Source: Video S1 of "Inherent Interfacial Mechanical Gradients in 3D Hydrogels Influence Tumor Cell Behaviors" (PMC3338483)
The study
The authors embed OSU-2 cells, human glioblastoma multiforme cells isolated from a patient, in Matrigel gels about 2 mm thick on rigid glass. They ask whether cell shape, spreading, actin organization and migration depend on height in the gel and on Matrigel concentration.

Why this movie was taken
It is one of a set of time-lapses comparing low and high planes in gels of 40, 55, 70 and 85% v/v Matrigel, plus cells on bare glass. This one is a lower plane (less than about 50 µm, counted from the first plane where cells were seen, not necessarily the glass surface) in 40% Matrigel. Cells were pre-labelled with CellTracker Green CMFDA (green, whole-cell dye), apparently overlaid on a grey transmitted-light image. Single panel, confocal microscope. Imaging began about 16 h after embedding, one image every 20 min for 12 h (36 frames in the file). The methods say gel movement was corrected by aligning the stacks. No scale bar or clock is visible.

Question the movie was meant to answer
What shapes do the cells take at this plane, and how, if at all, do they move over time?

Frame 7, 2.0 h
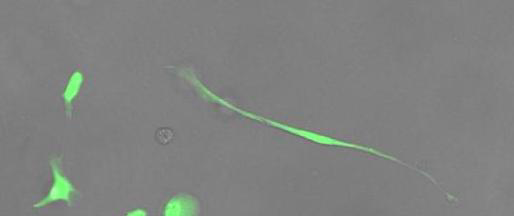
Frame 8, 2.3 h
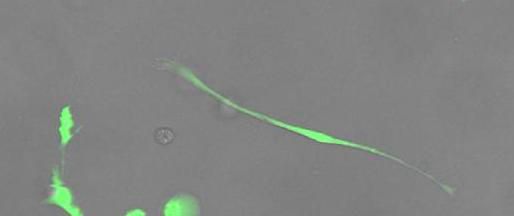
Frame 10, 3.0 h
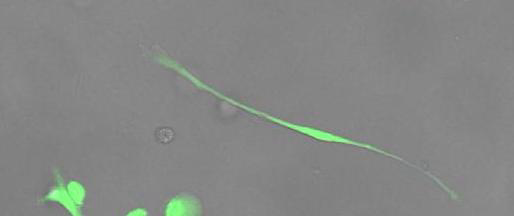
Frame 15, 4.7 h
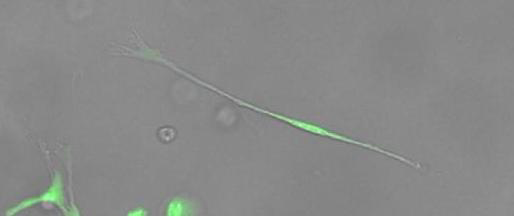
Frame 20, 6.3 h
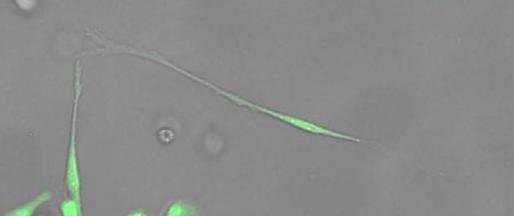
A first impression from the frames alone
One narrow corridor is used three times, in alternating directions. Seen: the compact cell travels down this line at 2.0-3.0 h. The second spindle extends and moves up nearly the same line at about 4.7-9.7 h, then slides back down it at 11.0-11.7 h. The paths overlap to within about a cell width. A very faint line seems to lie ahead of the second spindle's tip at 5.0-5.7 h. Inference: the first passage may have left an opened channel, deposited fibre or aligned matrix that later guides movement. If the departed compact cell is the returning spindle, it is retracing its own path. Glioma invasion along existing tracks is known, but reuse of a self-made track in soft Matrigel would be worth showing. Chance is a real alternative, with so few cells and a corridor near the field's edge.

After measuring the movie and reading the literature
Tumour cell returns toward a faint mark, once
In one field of soft gel near glass, a rounded tumour cell moved off and left a faint hollow mark, and about two and a half to three hours later a spindle cell (the same or another) extended along nearly the same line to that mark, but this happened once, no continuous track was found, and guidance was not tested.

What is missing comes first. This is one event in one field; no test of guidance could be run, and the search for a continuous track came out negative.

Glioblastoma cells low in Matrigel are long, bipolar and mobile. The first reader saw one corridor used three times. There are two independent uses. A compact cell rests at (74,74), elongates at 2.0 h, moves about 107 px down in an hour and leaves at the lower edge by 3.3 h. By 4.7-5.3 h a spindle extends up from nearly the same exit. After correction with a stationary speck, the axes differ by 0-5 px where both can be measured, less than a cell width. The spindle's body climbs only part way; its thin tip completes the route. The 'third passage' is that cell backing down its own axis.

The faint line ahead of the spindle is a mark already there. A hollow outline, about 8 by 21 um, lies where the compact cell had stretched before leaving. It exceeds all 51 background windows in 8 of 8 frames from f9 to f16, before the new tip reaches it (split-half). It is not detected in f8, is weak by line energy in f9-11, and is absent in f34-36 once the second cell has withdrawn. So only one of two departures left a mark. Whether it is a cavity, matrix or membrane is untested.

Between mark and tripod no line exceeds parallel controls, whereas the same measure finds the central cell's trail. In f6, just before the first passage, there is some extra vertical texture between the two cells, so an older shared line is possible, but it is not consistent across f1-6.

In two of five other movies a line is re-used: S3 by one spindle stretched along it, S5 by a cell body along a retracted process, without a measurable remnant. Neither shows a mark being revisited; S2, S7 and S9 show nothing comparable by eye. Bipolar shuttling plus a shared exit is therefore enough to explain the overlap.

Identity is unresolved: Fig. 6A shows two bodies at the exit at 6-7 h, and brightness falls in the central cell too at 3.3-4 h. Depth is unknown.

The paper's text read, Fig. 6 and Fig. 7 give shape and speed, not paths. Footprint-guided motion is established for epithelial cells on patterned surfaces (PMC8257581). What remains new is a single suggestive example in Matrigel. Labelled matrix, z-stacks and many marks, compared with chance, would settle it.

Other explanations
A. Guidance by what the first cell left (cavity, matrix or membrane), about 25%. For: mark present in f9-16 before the tip arrives; cells at this plane can leave visible trails, as the central cell does. Against: the mark covers the resting place only; no corridor track; no mark after the second withdrawal; no remnant in S5. A track too faint for compressed video is not excluded.
B. Shared attraction or an older line between tripod and upper region, about 20%. For: compact cell and tripod extend toward each other at f7-8; in f6, just before the first passage, vertical texture between them is 0.46 against a control maximum of 0.28; the second tip later meets the central cell's fan. Against: no excess in f1, f2 or f5 and only slight in f3-4 (0.33 vs 0.30, 0.39 vs 0.34); that test takes a maximum over several columns, and the unaligned f1-6 average shows little (0.09-0.17 vs 0.05-0.15).
C. Same cell retracing its path, about 40%, compatible with the above. For: it leaves and a spindle emerges within about 10 px and about 1 h. Against: a second bright body lies under the spindle at f18-21 and separates. Brightness cannot decide: the central cell's signal also halves from f11 to f13 (75k to 34k).
D. Artefact: compression noise alone is unlikely for the mark. Different depths remain possible.

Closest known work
Nearest opened: PMC8257581. MDCK cells on 1D/2D patterns leave fibronectin and laminin footprints that bias them to stay in visited ground and alter motion of a later batch. Same: reversal and re-use of visited ground. Differs: epithelial cells, patterned surfaces, tested with conditioned substrates. Left as new: one untested example in glioblastoma cells in Matrigel near glass, with a visible mark at the resting place. Also opened: PMC10980809, engineered microinterfaces guide cells in 3D gels; its introduction says microtracks may be native or arise from remodelling. Abstracts only: PMC9110550 (collagen channels), PMC11473597 and PMC9786993 (retraction fibres and migrasomes left by moving cells). Searches returned no direct match for glioma cells in Matrigel; coverage is limited to titles and abstracts in the open set.

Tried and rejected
Peak-intensity tracking of the speck drifted onto other objects before f16; its mark values, which showed no clear mark, were discarded and template tracking used. A check crashed after printing the speck track; only that was used. Identity from brightness: rejected. Corridor-long track: not above controls; the box test gave 0.31-0.35 at y 98-124 in f10-16 (about the 95-99% background level) but at x=56, off the corridor, so not counted. Mark as a lasting scar: not detected in f34-36. S5 second cell following the first cell's path: rejected (32-77 px apart), and no remnant on the process line. Older line before the first passage: only f6 clearly above controls.

